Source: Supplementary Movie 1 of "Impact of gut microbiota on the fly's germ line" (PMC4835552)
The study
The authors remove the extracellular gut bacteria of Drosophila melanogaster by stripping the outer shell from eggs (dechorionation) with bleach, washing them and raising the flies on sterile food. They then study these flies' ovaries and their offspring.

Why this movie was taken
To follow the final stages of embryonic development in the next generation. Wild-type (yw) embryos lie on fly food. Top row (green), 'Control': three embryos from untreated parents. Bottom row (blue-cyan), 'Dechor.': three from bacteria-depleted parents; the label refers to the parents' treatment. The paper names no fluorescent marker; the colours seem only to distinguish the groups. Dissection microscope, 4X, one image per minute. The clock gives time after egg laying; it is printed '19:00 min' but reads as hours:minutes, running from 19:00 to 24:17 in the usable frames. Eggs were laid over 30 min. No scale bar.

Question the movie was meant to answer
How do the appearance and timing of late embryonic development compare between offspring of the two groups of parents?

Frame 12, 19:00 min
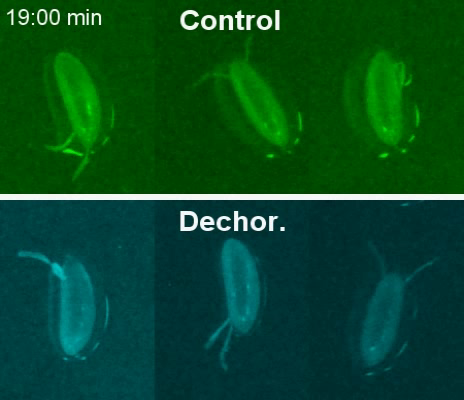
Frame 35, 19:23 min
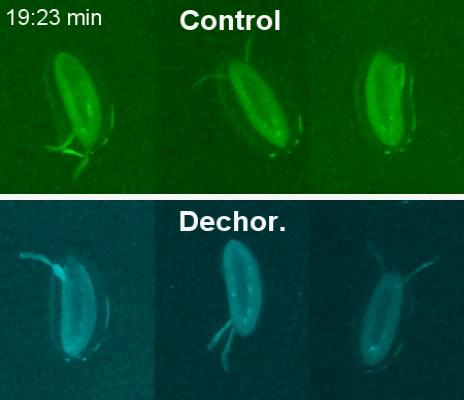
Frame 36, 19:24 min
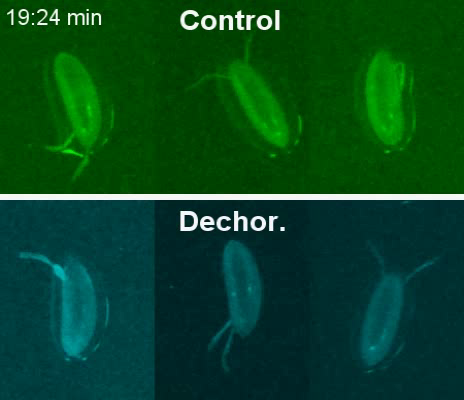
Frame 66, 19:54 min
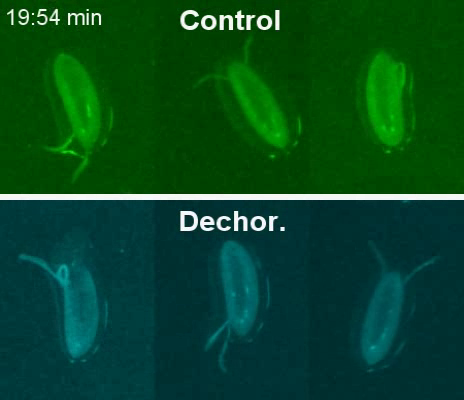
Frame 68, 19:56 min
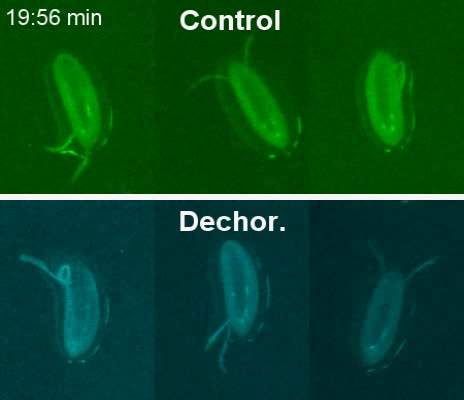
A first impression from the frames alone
The lead may be proportional: about 16% less time to hatching, close to the fractional shortening of the early nuclear cycles. Empty shells first appear at 20:00, 20:11 and 20:32 in offspring of bacteria-depleted parents, and at 23:54, 23:58 and 23:59 in controls. The means are about 20:14 and 23:57, so the first group takes about 16% less time. My notes called the companion film's 7.5 min shortening of nuclear cycles 11 to 13 a small part of the gap, which is true in absolute minutes. Those three cycles normally last very roughly 40 min near 25 °C, so 7.5 min is also somewhat under a fifth. Similar fractions would suggest that one factor slows or speeds the whole of embryogenesis, rather than an early head start or an early decision to hatch. A global maternal effect on metabolic rate would do this. So would a small temperature difference between recordings, because embryonic stages are known to scale nearly uniformly with temperature. The idea is an inference from two endpoints and six embryos.

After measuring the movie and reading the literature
Early hatching: proportional speed-up suggested but not shown
In this film all three offspring of flies without gut bacteria hatched before all three controls, in about 15.5% less time, but the paper's own averages shorten the early nuclear divisions by only about 10%, so a single uniform speed-up is possible but not shown.

The test this idea needs, several stages timed in the same embryos, cannot be run. No embryo in either film (0 of 8) is followed from cleavage to hatching, and this one offers no scorable stage between 19 h and hatching.

What is seen is clear. All three offspring of bacteria-depleted flies leave the egg before all three controls: about 20:00, 20:11 and 20:32 against 23:54, 23:58 and 23:59. That is 15.5% less time, and the 30 min laying window hardly alters it.

The similar fraction early on rested on a remembered 40 min. The companion film prints 53.5 against 46 min for cycles 11-13, a 14% saving, and my measurement of its last two intervals gives 14.5%. That is one embryo per group, sampled every 2.5 min, and my two intervals differ from each other: 22% and 9%. The averages in Fig. 2e give 9.7%, and Fig. 2d gives 17% at hatching. The difference between those runs from about zero to 15 points, wider if the three hatching replicates are treated strictly. The paper's stated 3 h, drawn as 24 to 21 h in Supplementary Fig. 5, would be 12.5%. Transcript staging at 2 h suggests a 25-33% lead, which the authors discount. A uniform factor is allowed, but the averages lean towards later stages gaining more.

Temperature is a weak rival: both groups lay on one plate and were imaged together, and the cycles were filmed at 25 °C. Their placement in the incubator for the preceding 17 h is not detailed. Reduced egg laying raises the question of retained, older eggs, but embryos at 40 min show no lead in nuclei or transcripts.

The metabolic reading is untested. Oxygen changes the speed of fly development unevenly, with the syncytial stage responding less, and temperature scaling was found uneven on reanalysis. Transcripts for breaking down sugars and fats are lower, not higher, in these embryos at 2 h. The same generation then pupates late, so no lasting speed-up is implied.

The nearest known result is the source paper itself, which states that the lead grows from nothing at 40 min to hours at hatching, with faster development before and after cellularisation. What remains new is dividing its numbers by each other, and the answer is unresolved. It is worth a simple experiment: time cellularisation, germ-band retraction, tracheal filling and hatching in the same embryos at a logged temperature.

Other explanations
Rivals 1 and the uniform factor divide the 70% above; 2-4 share the rest.
1. Uneven acceleration, more after cellularisation (about 45%). For: 17% against 9.7%; with a 10 min lead at 2 h the rest must shrink by 18%. Against: intervals overlap; the two assays differ in fly strain, chorion, medium and imaging.
2. Earlier hatching behaviour without faster morphogenesis after early development (about 12%). For: hatching was dropped as a landmark by Kuntz and Eisen because it is highly variable. Against: nothing direct; not testable here.
3. Temperature as main cause (about 10%). For: about 2-2.7 °C would suffice (Q10 2.5-2) and no log is given for the hatching assay. Against: Methods put both groups on opposite ends of the same plate, imaged simultaneously; cycles were filmed at 25 °C. How the eggs were placed during the preceding 17 h in an incubator is not detailed.
4. Head start from egg retention (about 8%). For: egg deposition falls sharply (Fig. 1c,d). Against: fewer mature oocytes are made (Fig. 1b), which can explain fewer eggs; 40 min nuclear counts and transcripts show no lead (Fig. 2b,c); retained eggs form a separate early mode, excluded below 15.5 h in PMC5054588; a head start does not shorten cycles.
5. Picked embryos: insufficient alone, since Fig. 2d has three replicates of >20 embryos.

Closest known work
Nearest: PMC4835552 (opened; source), same data and the idea of a growing lead. What is left as new is only the comparison of fractions, and it is unresolved.
PMC3998915 (opened): stages from cellularisation scale uniformly with temperature; hatching excluded as variable. Different cause, many landmarks.
PMC4670008 (opened): oxygen changes rate NON-uniformly, the syncytial stage responding less. A metabolic change therefore need not give equal fractions; the direction resembles Fig. 2d-e.
PMC8377445 (opened): intervals scale differently even with temperature, also on reanalysis of Kuntz and Eisen's data.
PMC7563405 (opened): Bactrocera from axenic parents show no change in egg-larval or egg-pupal duration, measured in days.
PMC5054588 (opened): genetic variation in duration of D. melanogaster embryogenesis; no microbiota.
PMC5916298 (opened, word search only): no offspring embryonic timing in the passages returned.

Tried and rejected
Movement and brightness traces aligned to hatching, to seek a compressed late stage: dominated by focus and exposure jumps, and Dechor. eggs give only 60-92 min before hatching. A first nuclear-compaction measure missed or split peaks because of the movie's paused frames; replaced by a version without the pauses. The match between 14% and 15.5% in the two films was kept only as a single-pair result because Fig. 2e gives 9.7%. Searches for an independent repeat of a maternal or microbial effect on Drosophila embryonic speed found none.

